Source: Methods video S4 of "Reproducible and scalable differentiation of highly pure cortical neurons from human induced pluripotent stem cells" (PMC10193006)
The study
The authors describe neural induction of human iPSCs by dual-SMAD inhibition, plating of precursors in dense spots, expansion of neural rosettes, and a final split into single cells for long-term culture. After that split, DAPT (a Notch inhibitor) and 5-fluorouracil with uridine are given for a limited time to push precursors to differentiate and to remove dividing cells. Cultures are then checked with markers and functional tests.

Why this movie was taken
It is a functional check of a culture at day 70 of differentiation. Cells are loaded with the calcium dye Fluo-4 (white on black, brighter when calcium rises). It is a single field with one channel, labelled Fluo4, and a clock running from 0 to 59 sec. No stimulus or drug added during imaging is mentioned. The iPSC line, frame interval and objective are not stated; no scale bar is seen in the first and last frames.

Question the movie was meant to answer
Does the calcium signal in individual cells change over one minute without stimulation, and if so, in which cells and how?

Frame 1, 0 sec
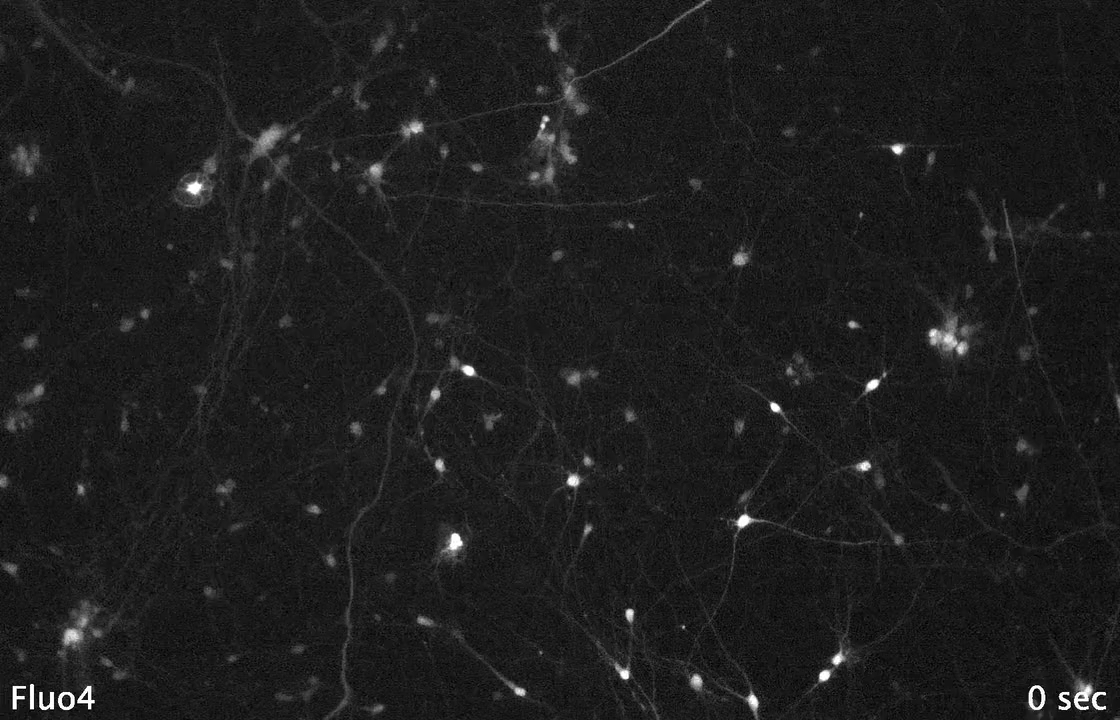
These are human cortical neurons derived from iPSCs, ten weeks into differentiation and growing as a sparse network. Single somata and small clumps are joined by long neurites, some bundled into thick cables that run between clumps and across open substrate, so the cells have already built much of the wiring over which signals could travel. In neurons generally, an action potential opens voltage-gated calcium channels, and calcium floods the soma within milliseconds. Pumps, exchangers and the endoplasmic reticulum then clear it over about a second or more, so Fluo-4 reports firing as a fast rise and slower fall. Glutamate receptors and internal stores can also raise calcium. With no stimulus mentioned, any transient should come from intrinsic excitability or synaptic drive, and its timing across cells would hint at which.

At time zero the cells differ widely. A subset of compact somata with fine processes, mostly in the lower and right-hand network, is very bright, while many others are barely above background. Some bright cells may be caught mid-transient, but Fluo-4 is not ratiometric, so dye loading, cell thickness or stacking in clumps could look the same. Persistently bright rounded cells, such as the haloed one near the upper-left clump, might be calcium-overloaded and dying. Only change over time will separate these.

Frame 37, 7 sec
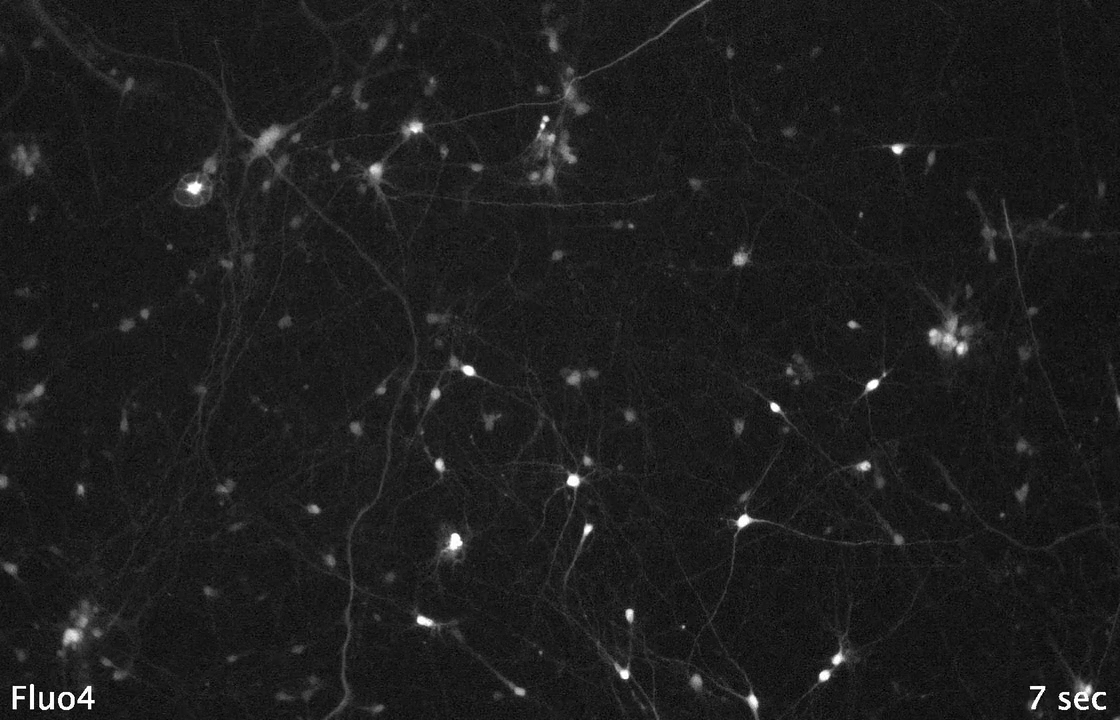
Individual neurons are raising their calcium spontaneously, in scattered places rather than all together. The multipolar neuron near the centre climbs from the first second, and by 4 to 5 sec its soma is close to the brightest level the movie can show and its fine processes stand out. A cell near the lower left and the elongated neuron just below the multipolar one, with its descending neurite, then both start at about 5 sec, only a fraction of a second apart. They lie well apart, so shared input or coincidence could explain this. Because calcium rises in neurites as well as somata, spikes opening voltage-gated channels are likely; in other iPSC-derived cortical cultures tetrodotoxin reduced or abolished such events (PMC10560759). Store release is not excluded here.

A rounded cell at the lower edge fades over the same interval, as does a soma in the right-hand network, so both were probably caught in the falling phase of a transient at time zero. The haloed one and several bright somata hold steady, so brightness alone does not mark activity. Only a few cells fire here, which is not a network-wide burst.

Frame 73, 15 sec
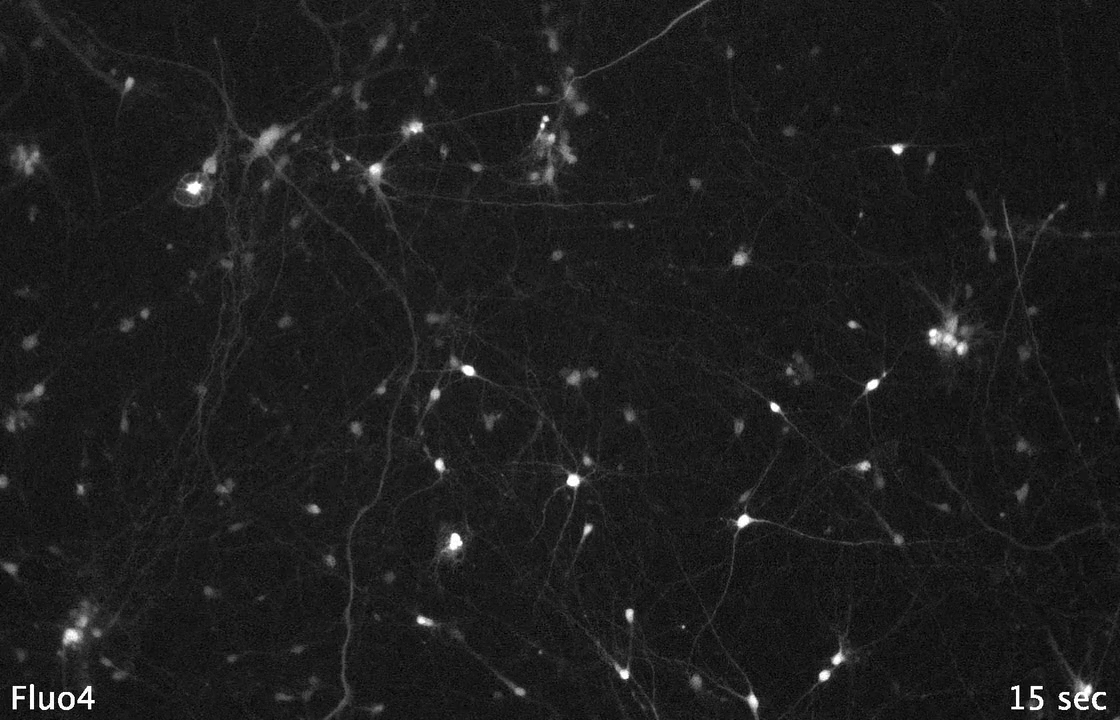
Spontaneous activity has moved to other cells, and those that fired earlier are now clearing their calcium. The elongated neuron below the multipolar one and the lower-left cell both dim over several seconds, so their rises were reversible transients, with pumps and exchangers probably catching up once firing slowed. The multipolar neuron itself stays bright, perhaps through continued firing.

Near the upper-left clump, a previously faint soma brightens by about 11 sec along with its long descending neurite. The neurite loses half its rise within about 2 sec, while the soma takes more than twice as long, as expected if a thin process, with more membrane per volume, clears calcium faster. A star-shaped neuron beyond the clump builds up slowly, and a small bright point beside it switches on at about 12 sec and stays up. The partner joined to the star-shaped neuron by a thick process shows a small step at nearly the same time. A soma in the right-hand clump brightens at 11 to 12 sec and a long fine neurite in the right-hand network at about 13 sec. The cell beside the haloed one begins its rise only at 15 sec. The haloed cell stays nearly flat, which fits poor health but does not prove it. The onsets remain spread out, though weak synaptic coupling is possible.

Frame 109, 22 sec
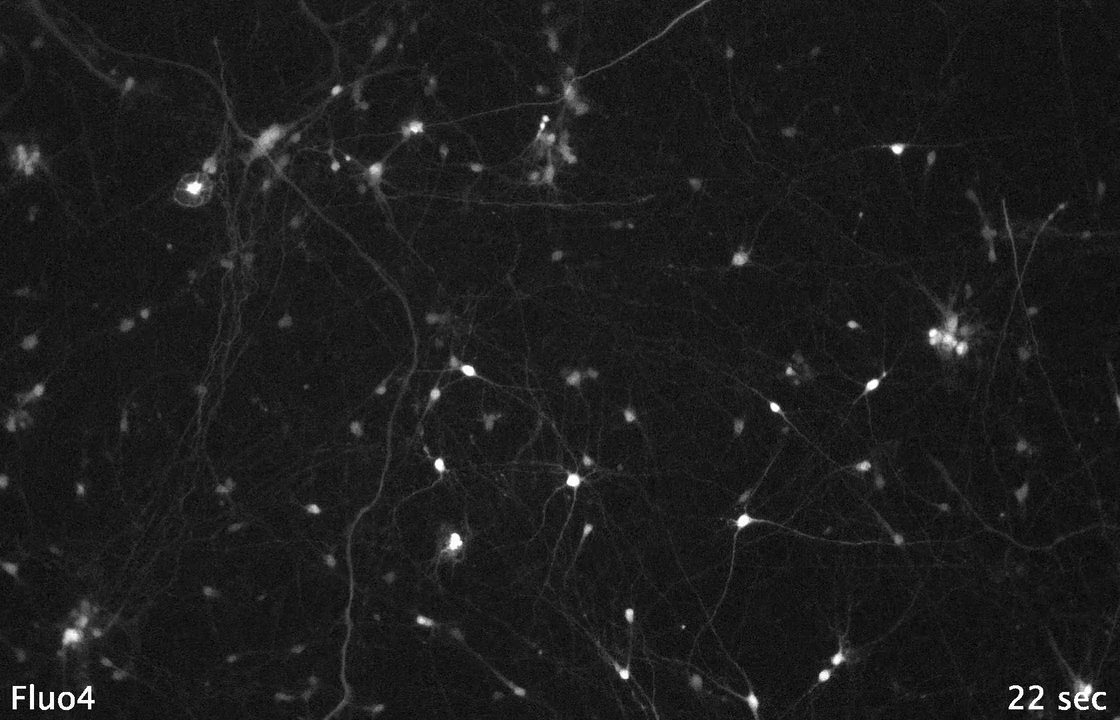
A fresh transient shows the asymmetry expected of neuronal firing. A faint soma up and to the right of the multipolar neuron, beyond the small cell that sits against it, brightens with its fine processes within about a second, by 16 sec. Its processes lose half of their rise within about 2 sec, and its soma takes considerably longer. That fits a brief spike burst admitting calcium faster than buffers, pumps and exchangers can clear it, although the dye's own calcium buffering also prolongs the decay.

The cell beside the haloed one peaks by 17 sec and then recovers. The slow-building star-shaped neuron and the soma near the upper-left edge also decline, so these rises were reversible too. The neuron joined to the star-shaped one steps up again at 17 sec, some 6 sec after its first step, while the star-shaped one is falling, so the two do not move together. A soma in the lower-left clump rises and partly falls at about the same time, as it had every 4 to 5 sec before, so some cells already fire repeatedly. As others recover, a small soma to the upper right of the upper-left clump lights up by 22 sec.

The multipolar neuron is still bright after some 18 sec; sustained firing or slow clearance could explain this, and near-saturated signal might hide smaller changes. The haloed cell changes little.

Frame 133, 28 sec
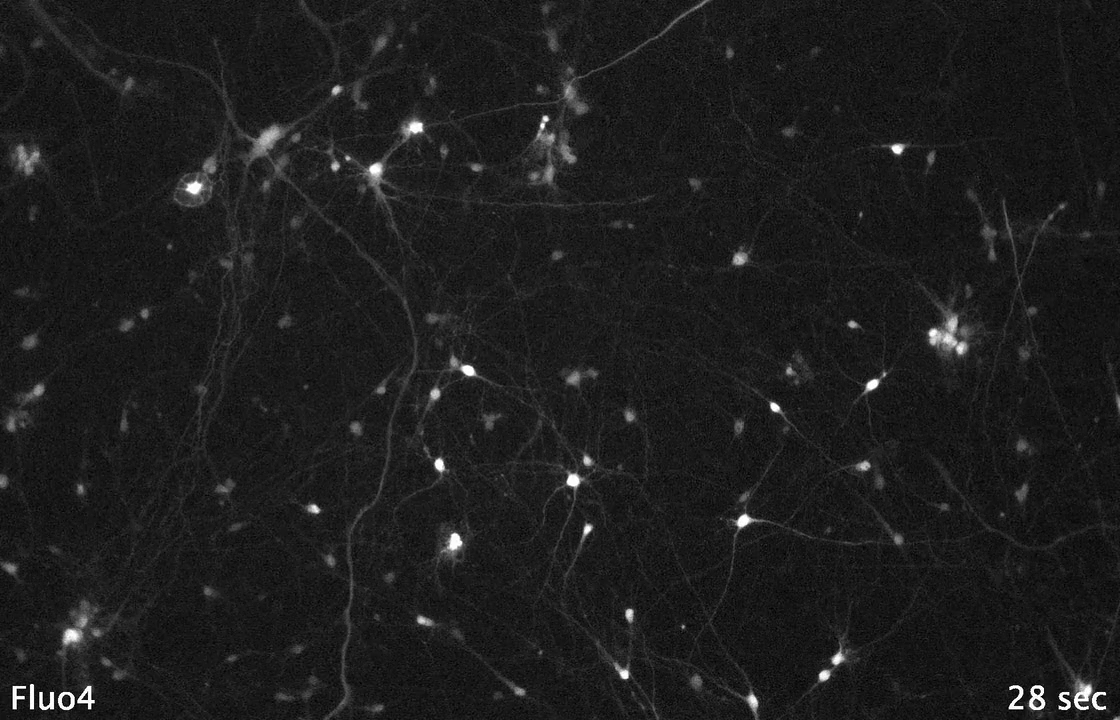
More neurons now show repeated firing. The elongated cell below the multipolar neuron, which had largely cleared its earlier rise, brightens again with its descending neurite at 24 sec, some 18 to 19 sec after its first event. Recovery and repetition argue against irreversible overload. Intrinsic bursting or recurrent synaptic input could re-excite it.

The star-shaped neuron right of the upper-left clump, which built up slowly before 15 sec and then declined, now jumps in soma and processes at 23 to 24 sec, holds a plateau, and steps up again at 27 to 28 sec. A second rise before full clearance probably reflects another spike burst adding to residual calcium. The neighbour joined to it by a thick process fires at 26 sec, abruptly, within a few tenths of a second; this is its third rise. The star-shaped cell's second step follows about a second later. That order would suit one cell helping to drive the other, but it is longer than a single synaptic delay and one sequence is not proof.

A soma in the right-hand clump also rises at 23 to 24 sec, and the small cell against the multipolar neuron begins a step at 28 sec. Several onsets near 24 sec could reflect shared input or chance; many other cells do not join.

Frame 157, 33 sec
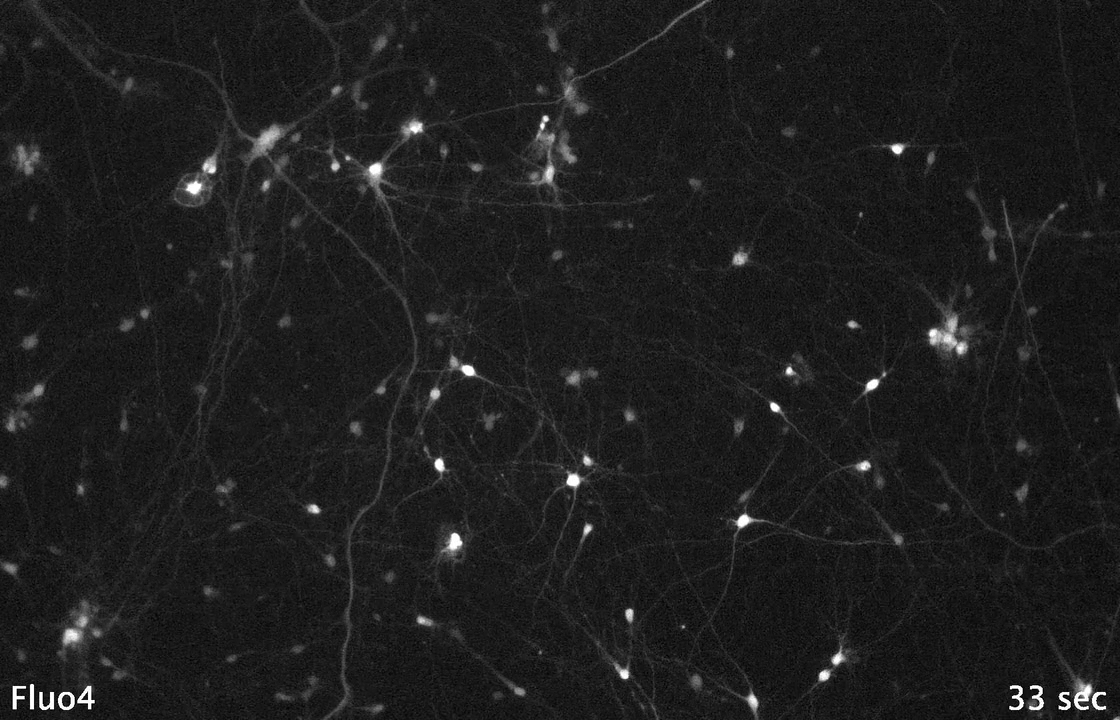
Activity is again shifting between cells, and another neuron shows a repeat event. The cell beside the haloed one, which had recovered from its earlier rise, climbs again from 31 sec, roughly 16 sec after it first fired. The elongated cell below the multipolar neuron is dimming again, so it has cleared part of its second calcium load too.

In the upper-centre clump, a faint soma and its branching processes brighten at 31 to 32 sec, as does a small soma just below the upper-left clump. In the right-hand network, a soma with a curved neurite, which had been fading since the start, brightens within about a second at 30 to 31 sec, so it too is firing again. These four onsets, far apart in the field, fall within about 1.5 sec. Common input could produce this, but so could chance, and most cells do not take part. A second soma in the right-hand network climbs from 29 sec over several seconds, which fits accumulating spikes better than one burst.

The small cell against the multipolar neuron has stepped up at 28 sec and stays raised. Of the joined pair right of the upper-left clump, the farther neuron fades while the star-shaped partner stays bright and steps up again near 32 sec, so even contacting cells recover independently. The haloed and multipolar cells remain steady.

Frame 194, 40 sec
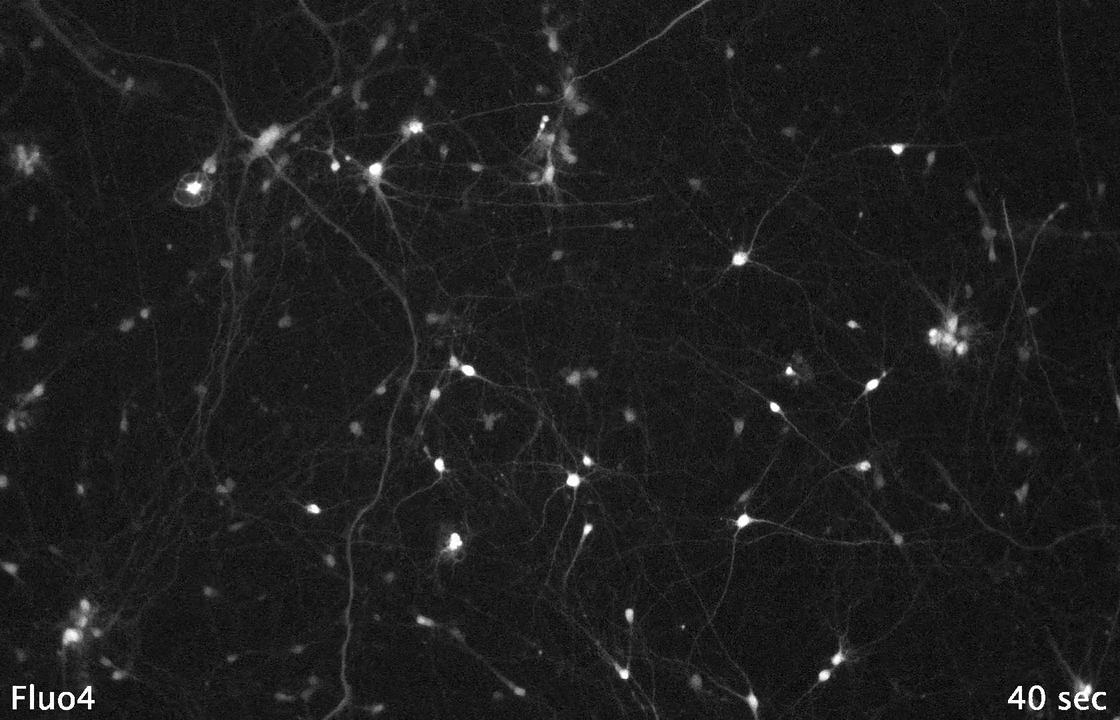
A previously quiet neuron right of the upper-centre clump fires abruptly near the end of this interval. Its soma holds at moderate calcium through 39 sec, then at 40 sec reaches close to its peak from one frame to the next, along with several long processes radiating from it. A rise this fast across soma and arbor is best explained by spikes invading the processes and opening voltage-gated calcium channels; a slow store-driven wave is less likely. It is not quite alone: the branched soma in the upper-centre clump, which had lost about half of its 32 sec rise, starts a second rise within a fraction of a second of it. Shared drive or coincidence could explain one such pairing.

The elongated cell below the multipolar neuron fires a third time at about 38 sec, some 14 sec after its second event against 18 to 19 sec before, so its rhythm is not fixed. The farther neuron of the joined pair repeats at 35 sec, about 9 sec after its last rise. In the lower-left clump a faint soma fires for the first time at 36 sec, followed about a second later by a cell just below the clump. The cell beside the haloed one and the small soma below the upper-left clump have both dimmed, so those rises were reversible too. The haloed and multipolar cells are unchanged.

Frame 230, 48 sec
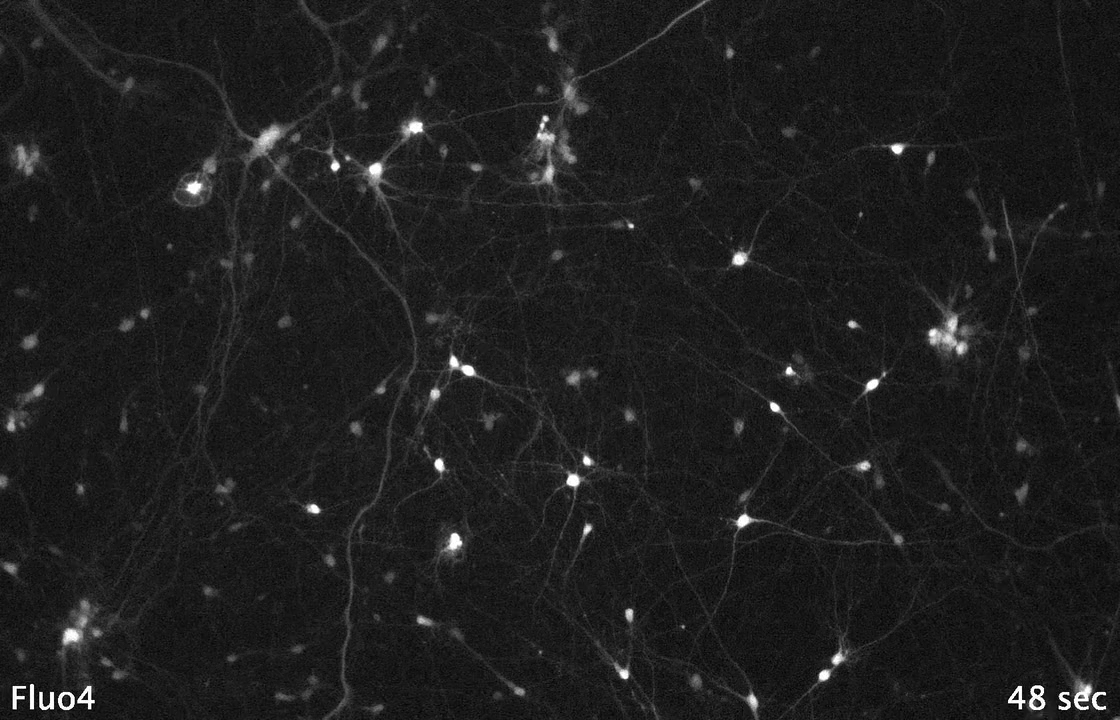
The neuron that fired at 40 sec is recovering in its processes first: their signal falls by about a third while its soma stays bright, consistent with thin processes clearing calcium faster, though the soma is close to the top of the scale, which flattens its decline. The elongated cell below the multipolar neuron and its descending neurite also dim, confirming a third reversible event there.

New rises appear elsewhere. Below and to the right of the upper-centre clump, a compact bright point brightens from about 43.5 sec together with a long thin neurite running through it, up toward the clump and down across open substrate. The point is therefore probably a small soma, or a swelling, on an active neurite and not an isolated calcium domain. About half a second later a small soma in the clump, where that neurite leads, fires sharply with branches of its own. That closeness in space and time suggests a link between the two, but one sequence cannot tell a synapse from shared input. The point keeps climbing while the clump soma starts to fall.

Left of the multipolar neuron, the smaller cell of a touching pair climbs over several seconds, probably through accumulating spikes, beside a steadily bright partner. The farther neuron of the pair by the upper-left clump fires again at 46 sec, some 10 to 11 sec after its last rise.

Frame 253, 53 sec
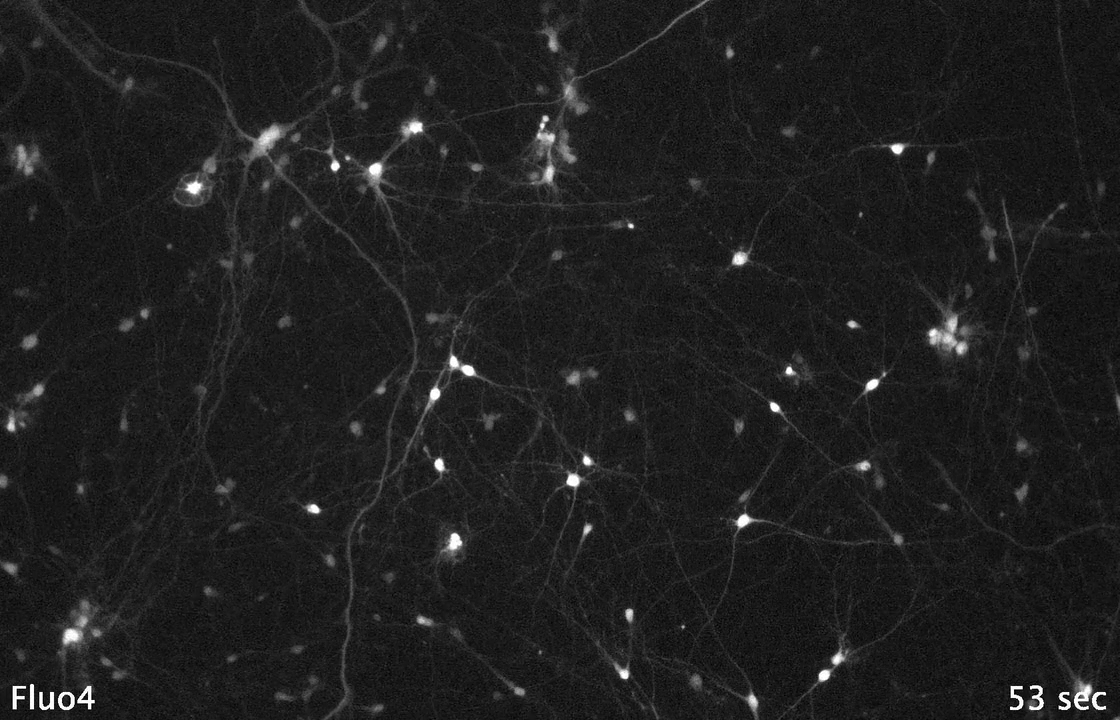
A previously modest neuron beside the touching pair, just below and to its left, now undergoes one of the clearest whole-cell events so far. Its soma and stout descending process brighten together within about a second, near 49 sec, and by 50 sec a fine neurite curving up past the pair also stands out. Such fast, extended recruitment is best explained by action potentials invading the arbor and opening voltage-gated calcium channels; a store-driven wave would probably spread more slowly. Calcium is still high at 53 sec, so firing probably continues, though slow clearance or near-saturated dye could prolong the plateau.

The smaller cell of the pair was already raised before this, so it could have helped drive its neighbour, but sequence and proximity do not show a synapse. The pair shows no clear further response. Elsewhere, the farther neuron right of the upper-left clump dims slightly, while most cells, including the haloed and multipolar ones, hold steady. Activity remains staggered.

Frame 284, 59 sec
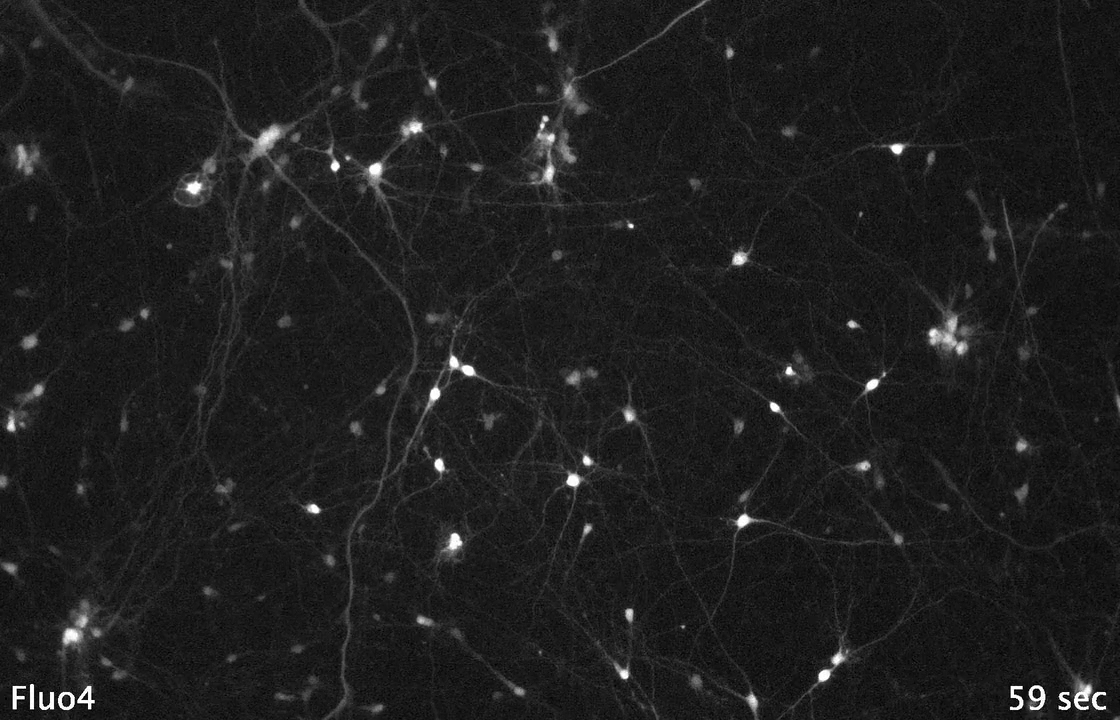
Spontaneous firing continues to the end of the minute, with three more small cells joining. A soma at the right of the network rises first, at 54 to 55 sec, and is already recovering by 59. A small soma above the farther neuron of the upper pair, silent until now, rises at 58 to 59 sec. Within half a second the faint soma up and to the right of the multipolar neuron, the one that fired at 16 sec, brightens with its fine processes. These last two lie far apart, so their closeness in time could be chance. The second event comes after about 43 sec, whereas other repeating cells have mostly waited from 4 to 19 sec, so cells keep their own timing. The branched soma in the upper-centre clump, for example, rises for a fourth time near 57 sec, having fired about every 8 to 9 sec.

The neuron that fired at 49 sec remains bright, so its recovery is not captured. The haloed and multipolar cells stay nearly flat. Over one minute, then, a minority of neurons show abrupt, often reversible and sometimes repeated transients, while others drift slowly upward, without a visible network-wide burst. They are excitable, but synaptic coupling would need blockers or paired recordings to show.

